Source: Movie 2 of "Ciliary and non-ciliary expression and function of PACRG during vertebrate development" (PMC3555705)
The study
The authors map where the gene PACRG is expressed in frog, mouse, rabbit and zebrafish embryos, and use an antisense morpholino (MO) that blocks its translation to test what it does in Xenopus laevis embryos, including in left-right axis development.

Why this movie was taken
The gastrocoel roof plate (GRP) is a ciliated epithelium whose cilia can move extracellular fluid. Fluorescent beads were added to dorsal explants to follow this fluid. Left panel (co): control; right panel (PACRG-MO): explant from an embryo injected with PACRG morpholino. Explants lie dorsal side down and are seen from the ventral side; anterior is up, and the embryo's right is on the left of the image. The opening frame shows the tissue, with the GRP outlined by white dashed lines. Later frames show computed bead tracks: each covers a 25 s window, coloured from green (0 s) to red (25 s), so a track gives direction and speed. The last window printed is 224-249 s. Playback is 40 times real time. Scale bars 50 µm.

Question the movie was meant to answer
How do beads move over the GRP in control and PACRG-MO explants, and does their movement differ in direction, speed or consistency?

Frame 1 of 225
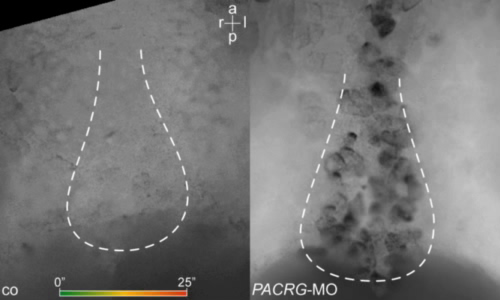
The gastrocoel roof plate is a transient ciliated epithelium at the back of the frog neurula's archenteron roof, widening posteriorly into the teardrop outlined in both explants. From other work, its central cells each carry a single motile cilium, placed posteriorly and rotating clockwise, so that the effective stroke drives fluid toward the embryo's left (PMC2814853). Flow-sensing cells at the left margin respond by lowering the Nodal inhibitor Coco, which frees Nodal signalling to set left-sided identity (PMC3772795). PACRG is known from other organisms as an axonemal protein at the inner junction between the two tubules of each outer doublet, where it matters for motility (PMC6994238), so its loss could weaken ciliary beating. Beads carried by the fluid will test whether the morphant still makes a directed leftward current.

At this point only tissue architecture can be judged, since individual cilia are not resolved and no bead tracks are drawn. The control plate forms a fairly smooth, even sheet. The morphant plate is strewn with dark, rounded cells that extend anteriorly along the midline, while the flanking tissue looks smoother. They may be plate cells that failed to integrate or flatten, or endodermal cells still lying over the plate, as reported in Xenopus after formin inhibition during gastrulation and neurulation (PMC9639825). Either would mean disturbed morphogenesis. Any loss of flow could therefore reflect faulty epithelial organisation, covered or misplaced cilia, as well as defective motility.

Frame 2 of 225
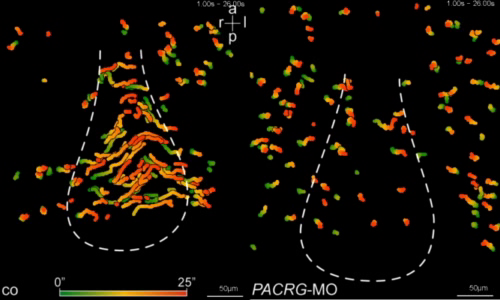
The control plate is pumping fluid toward the embryo's left. Over it, beads travel tens of micrometres within the 25 s window, roughly a few µm/s, and the time order along the tracks runs from right to left. Neighbouring paths share one arch, angling anteriorly toward the midline and then posteriorly toward the left margin, so many cilia are probably adding their strokes to one current. Bead displacements shorten sharply beyond the margins, placing the pump in the plate itself.

The morphant plate generates little comparable current. Most of its beads move less than about 10 µm, like those on the flanks, with a longer leftward path of about 25 µm near the left margin. Plate beads lean left, but right-flank beads do too, while left-flank beads head back toward the midline. Slow bulk fluid movement converging on the midline could therefore account for much of the plate's lean. Viscous drag stops fluid almost at once without driving, so effective ciliary propulsion must be weak. Immotile, sparse, short or poorly polarised cilia could all explain this. Few beads were tracked there, so later windows must test consistency.

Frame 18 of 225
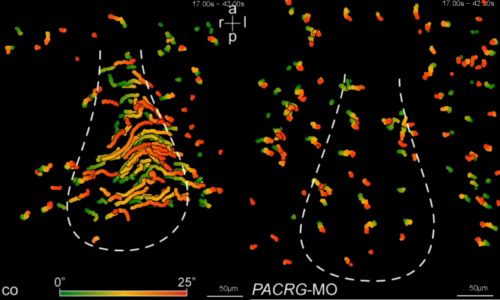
The control plate keeps its leftward current running. New beads entering the right side follow nearly the same arch as those before them, and the longest tracks still cover roughly 50 µm or more in 25 s, about 2 µm/s or faster. A route that persists as the beads are replaced points to cilia holding a stable orientation and beating continuously, rather than to a transient surge of fluid. Beads still slow just past the left margin, as expected where ciliary drive ends. The most posterior part of the plate carries too few tracks to judge its flow.

The morphant plate still fails to build such a current, and more beads now sample its middle and posterior parts. Most creep only about 10 µm, left and posteriorly, at the pace and heading of right-flank beads, whereas left-flank beads still head toward the midline. One near the anterior right margin moves farther left, while some at the left margin move posteriorly. Residual ciliary beating could cause these local paths, but drift remains possible. The better sampling strengthens the case for weak flow, though this window overlaps the earlier one.

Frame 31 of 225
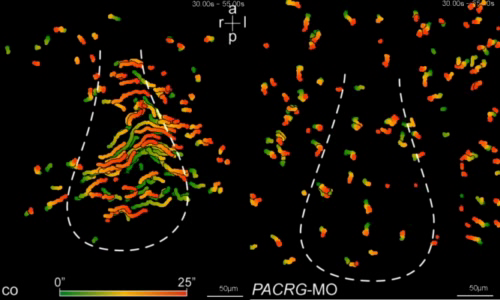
The control plate is still driving the same leftward current in a window (30-55 s) that no longer overlaps the first one. Its cilia are therefore sustaining the flow rather than finishing a brief surge. Fresh beads follow the established arch, and late-starting tracks now also cross the narrow anterior plate toward the left. More beads now appear just beyond the anterior left margin, where their paths shorten. This fits fluid being delivered across that margin and losing momentum once it leaves the ciliary drive.

The morphant plate shows no delayed onset of flow. Beads over its middle and posterior parts move only a few micrometres to about 15 µm, many of them posteriorly, and some beads off the plate do the same. Slow bulk drift therefore explains much of this motion. The longer leftward path at the anterior right margin has ended without a successor, so any remaining ciliary propulsion there is probably local and unsustained. These tracks cannot distinguish immotile cilia from missing or misoriented ones.

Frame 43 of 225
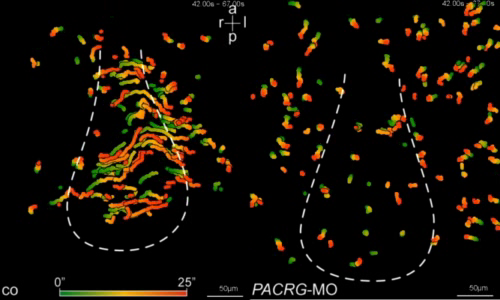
The control plate keeps moving fluid across its whole sampled width, and now shows how the current is fed. A bead that began on the right flank crosses the right margin and continues onto the plate, so leftward export is probably balanced partly by fluid drawn in from the right. Mid-plate beads keep the arch, while those farther back take flatter leftward paths. Local cilium orientation or plate shape could bend the flow differently in these regions.

The morphant plate still lacks a coherent current, but one bead in its anterior left part travels roughly 30 µm toward the left margin, clearly farther than its neighbours. A small patch of cilia probably still beats there, although a local eddy is possible. Beads elsewhere on the plate advance little. Several posterior tracks have simply stopped being extended, so their shrinking traces reflect lost tracking rather than slowing flow.

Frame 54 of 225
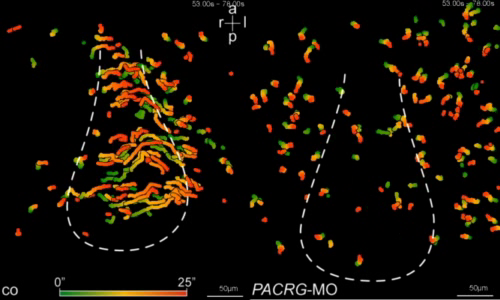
The control plate now shows a strong leftward current farther back. Beads that were part-way across this region have carried on to the posterior left margin, where several paths bunch together and just cross it. Cilia across this broader region are therefore probably pumping alongside those beneath the mid-plate arch, which fresh beads still follow. Newly tracked beads also move left across the narrow anterior plate. Almost none of the 30-55 s motion is left in this window (53-78 s), so the agreement in direction supports stable cilium orientation. The most posterior rim remains nearly unsampled.

The morphant plate has not recruited a comparable current. The longer path near its anterior left margin is now mostly an older trace, with little clear extension and no equally long successor, so any ciliary drive there remains local or intermittent. Newly tracked mid-plate beads make only short movements, and the leftward lean of earlier windows has gone from the plate as a whole. Some of these tracks are brief because they began late, and sparse posterior sampling could still hide weak flow.

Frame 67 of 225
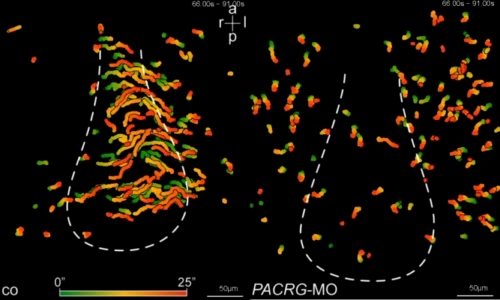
The control plate is driving leftward flow across the stretch that earlier lay between its anterior and mid-plate streams. Beads newly tracked there climb anteriorly and then turn left along the same arch, so the earlier gap probably reflected too few beads rather than a patch of idle cilia. Motion is uneven across the plate, however. The few beads at the right margin barely advance, while those over the centre travel farthest. From other work, cilia on the sensory cells at the plate's lateral margins are non-motile (PMC9260042), so the central cells probably do most of the pumping.

The morphant plate moves another bead leftward in its anterior left part, near the earlier long path. It covers roughly 25-30 µm in about 10 s, close to control speed. This recurrence favours a small patch of working cilia over a chance eddy, so ciliary drive is probably not lost everywhere. Beads farther back on the plate now creep mostly posteriorly and toward the right, as do those on the left flank, so the run goes against the surrounding drift and no shared leftward current forms.

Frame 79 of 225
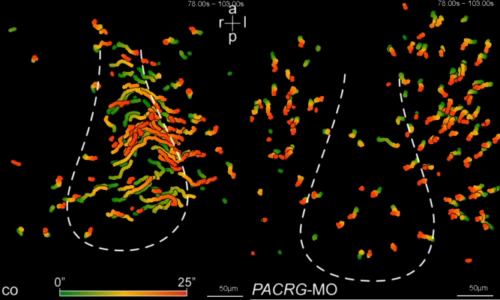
The control plate is now exporting fluid most visibly from its middle. Newly tracked beads there rise along the arch and descend together to the left margin, and two continue leftward roughly 30-40 µm past it. This extends the earlier view that beads slow just outside. Viscous coupling lets the ciliary stream pull neighbouring fluid along, so cells at and beyond the margin are probably also exposed to flow. Tracks in the anterior and posterior regions are mostly older traces with few successors, so sparse beads, rather than stalled cilia, may explain their quieter look.

The morphant plate has not sustained its anterior left stream: that long path has aged without a clear extension or replacement, leaving local ciliary drive brief or intermittent. Several mid-plate beads creep posteriorly or toward the right, and one at the posterior left margin moves inward, opposite to normal flow. Some left-flank beads drift similarly, which favours slow bulk drift over reversed ciliary pumping.

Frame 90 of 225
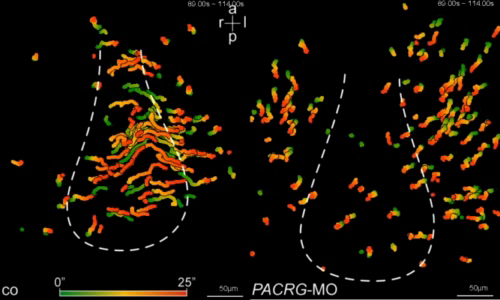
The control plate keeps its current supplied from the right. Beads newly tracked in its right half move left and join the mid-plate arch, and the narrow anterior plate again carries a cluster of leftward paths. This supports the earlier guess that quiet regions lacked beads rather than beating cilia. A bead near the posterior right edge moves anteriorly, roughly 20 µm in 25 s, slower than the central stream and across its direction. Fluid there is probably being drawn toward the pumping region, although weaker or differently tilted local cilia could also turn it.

The morphant plate has let its anterior left stream lapse: the long path has expired without a comparable successor. Its beads now move about 10 µm each, mostly posteriorly and toward the right, opposite to normal flow and to their own leftward lean in the first windows. Left-flank beads share this heading, and right-flank beads also go posteriorly, as far or farther. A reversal shared with tissue outside the plate points to bulk drift rather than reversed ciliary pumping, though the drift could mask a weak leftward push.

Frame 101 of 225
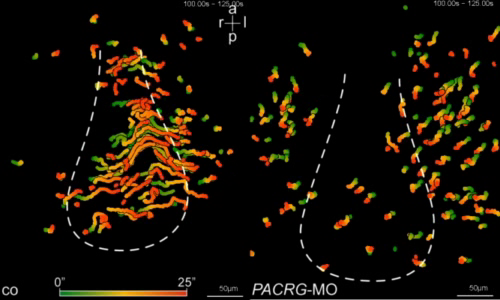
The control plate keeps its left-directed current, now visibly fed along the posterior plate. A bead track from the right margin lengthens into the plate's centre, while farther back a bead stream carries on to the left margin, so ciliary drive probably spans most of this width. The bead that was climbing near the posterior right edge turns left and then curls back posteriorly. This weakens the idea that fluid there is simply drawn toward the central pump. A local eddy, or cilia with a different tilt, fits better. Other tracks crumple into small loops just anterior to the arch and in the posterior mid-plate. Near-surface swirling around individual rotating cilia could cause this, but leftward transport still dominates.

The morphant plate shows no recovery: most of its beads creep about 10 µm, with a few reaching 20-25 µm, posteriorly and toward the right, and one at the posterior left margin moves slightly inward. Beads on both flanks keep the same slow heading, so drift common to the explant explains the plate's motion. The deficit looks persistent rather than a pause, though sampling on the plate remains thin.

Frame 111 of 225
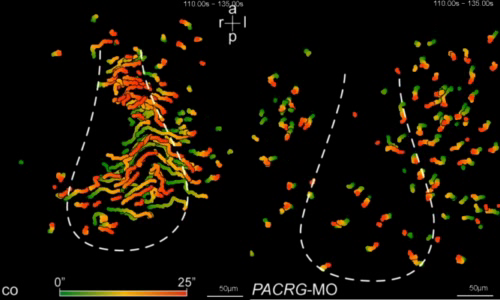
The control plate is now moving fluid most clearly through its narrow anterior part, where many newly tracked beads travel leftward and several angle posteriorly along the left margin. The anterior cilia therefore seem to pump as steadily as those farther back, and their earlier uneven look probably reflected bead supply. Fresh beads also retrace the mid-plate arch, so its shape is probably set by a lasting pattern of cilium tilt or tissue shape. The small loops just anterior to it have aged without comparable successors, so any swirling there was brief. The posterior stream is now mostly older traces, which leaves its current state uncertain.

The morphant plate still shows no shared current, although a few more beads sample it. One near the anterior left margin moves about 10-15 µm leftward, while the bead at the posterior left margin keeps creeping inward. Many flank displacements look shorter than before, so drift may be easing, yet no leftward flow is unmasked. That weakens the idea that drift was hiding substantial ciliary drive.

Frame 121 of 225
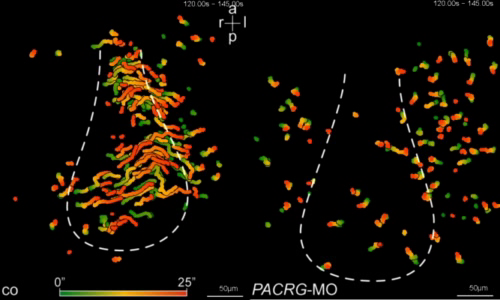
The control plate is still pumping leftward across its posterior half, which settles the doubt left by the ageing traces there. Successor beads now run from near the right margin into the centre, and others continue toward the left margin, so the drive persisted while the beads changed. Farther back, where a bead had curled, a newer one travels roughly 30 µm leftward. This favours a brief local eddy over cilia fixed at an aberrant tilt. The mid-plate arch is renewed again. A gap opens between it and the anterior stream as older tracks expire, but beads on both sides keep moving left, so sparse sampling is the likelier cause.

The morphant plate again moves a bead leftward near its anterior left margin, about 25 µm within the window, while most neighbours and flank beads travel much less. Recurrence at this site strengthens the case for a few working cilia. Elsewhere beads creep in mixed directions, so this remnant drive does not build a plate-wide current.

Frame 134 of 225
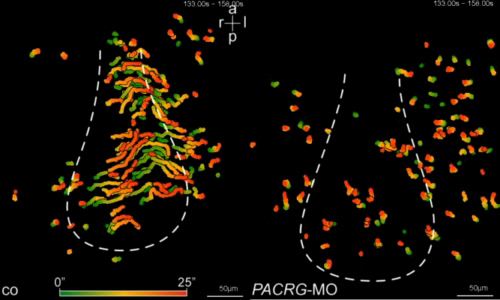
The control plate renews its leftward current from the right half of its middle, where newly tracked beads climb anteriorly toward the midline along the limb feeding the arch. Several cover roughly 30 µm in about half the window, so ciliary drive there has not weakened. Others move left along the front of this stream and narrow the gap noted earlier, again favouring too few beads over idle cilia. The anterior plate also bends its flow into a small arch, with paths turning posteriorly across the left margin. This curvature at two levels probably reflects a shared pattern of cilium tilt or the plate's geometry.

The morphant plate gains more beads in its middle and posterior parts, and they show a new heading: most now creep anteriorly rather than posteriorly. Many began late, so short length alone says little, but right-flank beads have turned the same way. A reversal shared across the explant is what changing bulk drift would produce, and it adds no leftward flow. Near the anterior left margin, the longer path is ageing among short, clustered displacements, so the small patch of drive again looks intermittent.

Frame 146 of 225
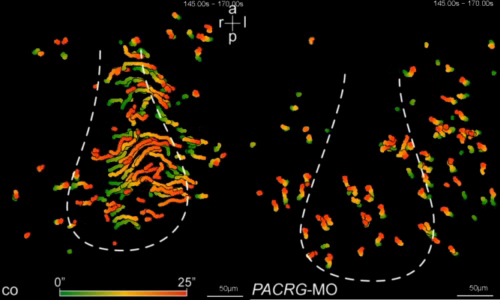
The control plate carries individual beads over the whole arch: those climbing its right limb earlier have passed the crest and now head toward the left margin. Each bead therefore passes from one group of cilia to the next without stalling, as expected if their tilts are coordinated. A newly tracked bead on the right side of the mid-plate moves roughly 25 µm left and feeds into this stream. Successors farther back keep crossing toward the posterior left margin, though a few paths there and beneath the arch are short or crumpled, probably from local swirling.

The morphant's mid-plate and posterior beads have now been followed for longer yet still advance only about 10-15 µm, so their late start does not explain their short paths. Nearly all end farther anterior, and beads on both flanks do the same, so the whole field of fluid is drifting together at well under 1 µm/s along the axis rather than across it. The anterior left patch shows clustered displacements without a new long leftward path.

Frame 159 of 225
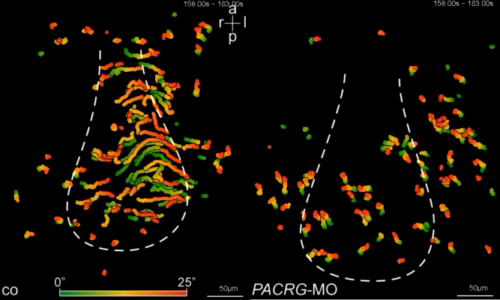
The control plate is linking its anterior and mid-plate streams near the left margin. A newly tracked bead between them runs posteriorly along that margin toward the descending limb of the arch, covering roughly 30 µm in about 10 s, while another moves left along the front of the arch. Fluid there is clearly being driven, so the gap noted earlier was too few beads. Beads also enter from the anterior right margin and cross from the posterior right toward the centre, so supply from the right continues along much of the plate. A cluster at the right end of the arch stays crumpled, probably where drive is weaker or locally swirling.

The morphant plate still moves beads only short distances. Several in its middle and posterior right end farther anterior and slightly right, as do many on the left flank, so changing bulk drift explains them better than reversed ciliary pumping. A few near the posterior right margin creep left, but the anterior left patch produces no new long path.

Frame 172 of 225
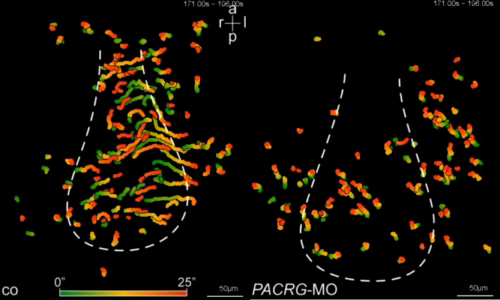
The control plate picks up beads that had lingered at the right end of the mid-plate arch and carries them along it. They climb toward the crest over several seconds, so the crumpled tracks there marked a brief slow or swirling entry rather than a lasting weak spot in ciliary drive, as the last note suggested. Other beads finish their descent and cross the left margin, while new ones traverse the anterior plate. Between these streams, a few paths hook or loop within about 10-20 µm. Loops seen there earlier seemed short-lived, but their recurrence suggests an intermittently swirling zone, perhaps from beads passing close to single rotating cilia or from less aligned tilts.

The morphant plate gains several mid-plate beads, yet they move only about 10-15 µm with no shared leftward heading. Its anterior left patch is reduced to a few short displacements, so better mid-plate sampling still reveals no coherent current.

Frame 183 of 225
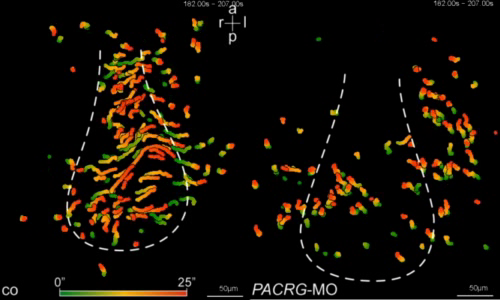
The control plate carries beads up and over its mid-plate arch much faster than my earlier estimate of about 2 µm/s. One bead climbs the right limb at roughly 9 µm/s, rising about 45 µm in 5 s, then crosses the crest and starts down toward the left margin, and a second follows almost the same route at about 7 µm/s. Such close repetition favours coordinated cilia giving a fixed local direction over chance swirling. Near the posterior right edge, many newly tracked beads make short movements in mixed directions, while those nearer the centre still run left. Cilia there are probably weaker or less aligned, though several of these tracks are brief because they started late.

The morphant plate still builds no shared leftward current. Its mid-plate beads creep about 10 µm, nearly all anteriorly, as do most beads on the flanks, and the anterior left patch adds only a slight leftward movement. A right-flank bead moves roughly 20 µm toward the right, away from the plate, as far as most plate beads or farther. Drift therefore remains a sufficient explanation for most of this motion.

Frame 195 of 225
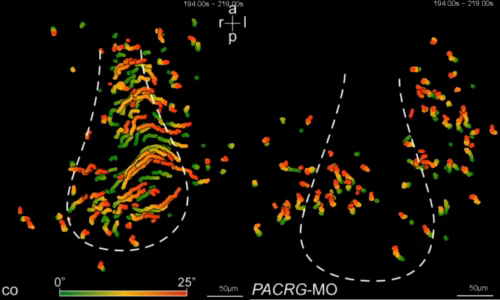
The control plate sends several beads in succession over the mid-plate arch along almost parallel paths, so the fast route seen in the last note is sustained. One bead completes the descent and crosses the left margin. Farther back, another runs left and also anteriorly, tracing roughly 50 µm within the window. The posterior stream thus slants toward the same stretch of left margin that the arch descends to, suggesting that regionally different cilium tilts, or the plate's shape, focus flow there. Beads also enter across the right margin, and renewed arches in the anterior plate echo the mid-plate pattern.

The morphant plate remains without a common current. Its mid-plate beads advance about 10-15 µm at most, many ending farther anterior, as do some on the right flank and a posterior bead, which fits shared drift. The longer path at the anterior left patch expires; only short leftward movements persist at the left margin. Most posterior tracks have expired too, so weak flow there cannot be excluded.

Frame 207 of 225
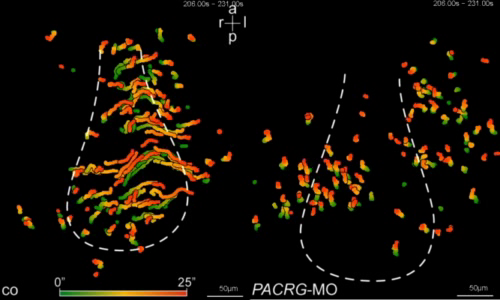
The control plate now carries fluid along an almost unbroken route across its full width. Beads that entered at the right margin on a wavy path go on leftward and join the limb climbing to the mid-plate arch, while others descend from the crest and travel roughly 15-25 µm past the left margin. Right-side supply, central pumping and left export thus run together, probably because neighbouring cilia hand fluid on in compatible directions. Farther back, a path that hooked briefly straightens leftward, and motion there now crosses the posterior left margin, so local swirling does not trap the stream. Near the posterior rim, beads still move only short distances, several anteriorly and some hooking back, so drive there is probably weak or poorly aligned.

The morphant plate gains mid-plate beads, yet most creep about 10-15 µm anteriorly, as do neighbours on the right flank. This strengthens the case for shared drift. A few beads appear in the scarcely sampled anterior plate, but they are too newly tracked to judge flow.

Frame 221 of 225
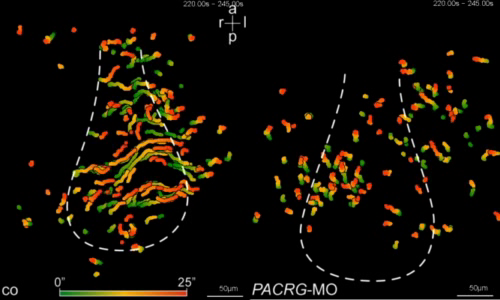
The control plate keeps its leftward pump running to nearly the end of the recording, and its posterior stream now forms a second arch. Successive beads there rise gently toward the midline and converge on the left margin along close, parallel paths, while the mid-plate arch broadens as new beads follow it. Posterior cilia are therefore well coordinated in this stretch too. Between the mid-plate and anterior streams, several new paths run anteriorly or crumple, which fits the intermittent swirling noted there before. A bead near the posterior rim curls without crossing the plate, again suggesting weak or poorly aligned drive.

The morphant plate's few anterior beads have now been followed longer yet advance only about 10 µm, so no hidden current appears there. Mid-plate beads remain similarly slow and still head mostly anteriorly, like those on the flanks, and one posterior bead moves about 20 µm toward the right. Coherent ciliary propulsion remains absent, but its cause, whether motility, cilium placement or tissue organisation, stays unresolved.

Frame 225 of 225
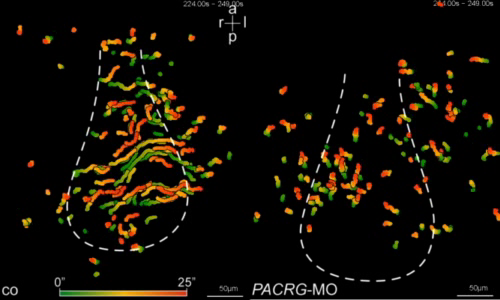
The control plate is still pumping leftward as the recording ends. A bead just anterior to the mid-plate arch climbs roughly 20 µm in 4 s, onto the path of another that is bending left. Anterior-running paths there may thus be a steeper arch, making me less confident in the swirling I proposed. Another bead further anterior runs left at similar speed, and arch beads again cross the left margin.

The morphant plate ends without a shared leftward current; mid-plate beads add only small, mostly anterior displacements.

Over about 250 s, control cilia thus sustain fast leftward flow, arched and locally uneven, whereas morphant beads drift slowly in a direction that swings from left and posterior, to right and posterior, to anterior, largely in step with beads off the plate. Only a patch near the anterior left margin shows occasional leftward drive. This supports PACRG being needed for effective flow, and such a loss would probably impair the left-margin cue that lowers Coco. These are single explants, the morphant's posterior plate is barely sampled, and motility and tissue-organisation defects cannot be separated here.

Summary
The frog GRP is a ciliated epithelium. In other work, its posteriorly placed, rotating cilia drive fluid leftward (PMC2814853), and left-margin cells respond by lowering Coco, which frees Nodal signalling (PMC3772795). The movie shows only the tissue and the flow.

The control plate pumped leftward from the first bead window to the last (224-249 s). New beads kept retracing the same arched mid-plate route as others left, so the drive was sustained. Anterior and posterior streams ran alongside it wherever beads sampled them. Beads entered slowly from the right, sped up across the plate and crossed the left margin, slowing beyond it. The fastest climbed the arch at about 9 µm/s for 5 s (near 200 s). Brief curls, and short tracks near the posterior rim, show that the drive was uneven.

The morphant plate, strewn with dark, rounded cells in the opening frame, never formed a leftward current. Most beads moved about 15 µm or less per window, at the speed of beads on the flanks. Their heading swung from left and posterior (first 55 s), to right and posterior (about 80-125 s), to anterior (from about 135 s), largely in step with the flanks, as bulk drift would. Occasional longer leftward paths appeared near the anterior left margin.

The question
The two plates differ in direction, speed and consistency. Control beads move mainly leftward at about 2-5 µm/s on the longer tracks, along routes that successive beads repeat. Most morphant beads creep at about 0.7 µm/s, on and off the plate alike, in a heading that drifts with time rather than staying leftward; a few local leftward runs approach control speed but do not persist. The non-overlapping windows at frames 54 (53-78 s), 111 (110-135 s), 172 (171-196 s) and 225 (224-249 s) show this.

The movie clearly answers how beads moved in these two explants. It only partly supports a general PACRG requirement: each condition has one explant, morphant plate sampling is sparse, and cilia are not resolved. Speeds are estimates from the drawn tracks.

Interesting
1. Control flow arches, running anteriorly to the midline and then posteriorly. Cilium tilt may differ between the right and left halves, or plate curvature may bend the flow. The pattern is clear here; its cause is uncertain. Test: map basal-body position and ciliary tilt in the same explants used for bead tracking, and compare with a fluid model.

2. Dark, rounded cells occupy the morphant plate. In this study's gastrulation movie, a morphant embryo fails to form a dorsal lip, so the plate may have been misassembled; endoderm covering the plate is another possibility, seen after formin inhibition (PMC9639825). Either could disrupt flow independently of ciliary motility, as could damage, delay or MO toxicity. The difference is clear, its meaning uncertain. Test: image cell outlines and cilia in replicate stage-matched morphants, with control MO and MO-resistant PACRG mRNA rescue.

3. Leftward runs recur near the morphant's anterior left margin (for example, around 42-75, 66-91 and 110-145 s). About half of the bead steps followed there exceed 1 µm/s leftward, against about 1% elsewhere on the plate, while the neighbouring left flank drifts the opposite way. A few cilia may still work there, perhaps because knockdown is mosaic; drift alone is unlikely, a local eddy possible. Confidence is moderate. Test: high-speed imaging of cilia with a lineage tracer for the MO.

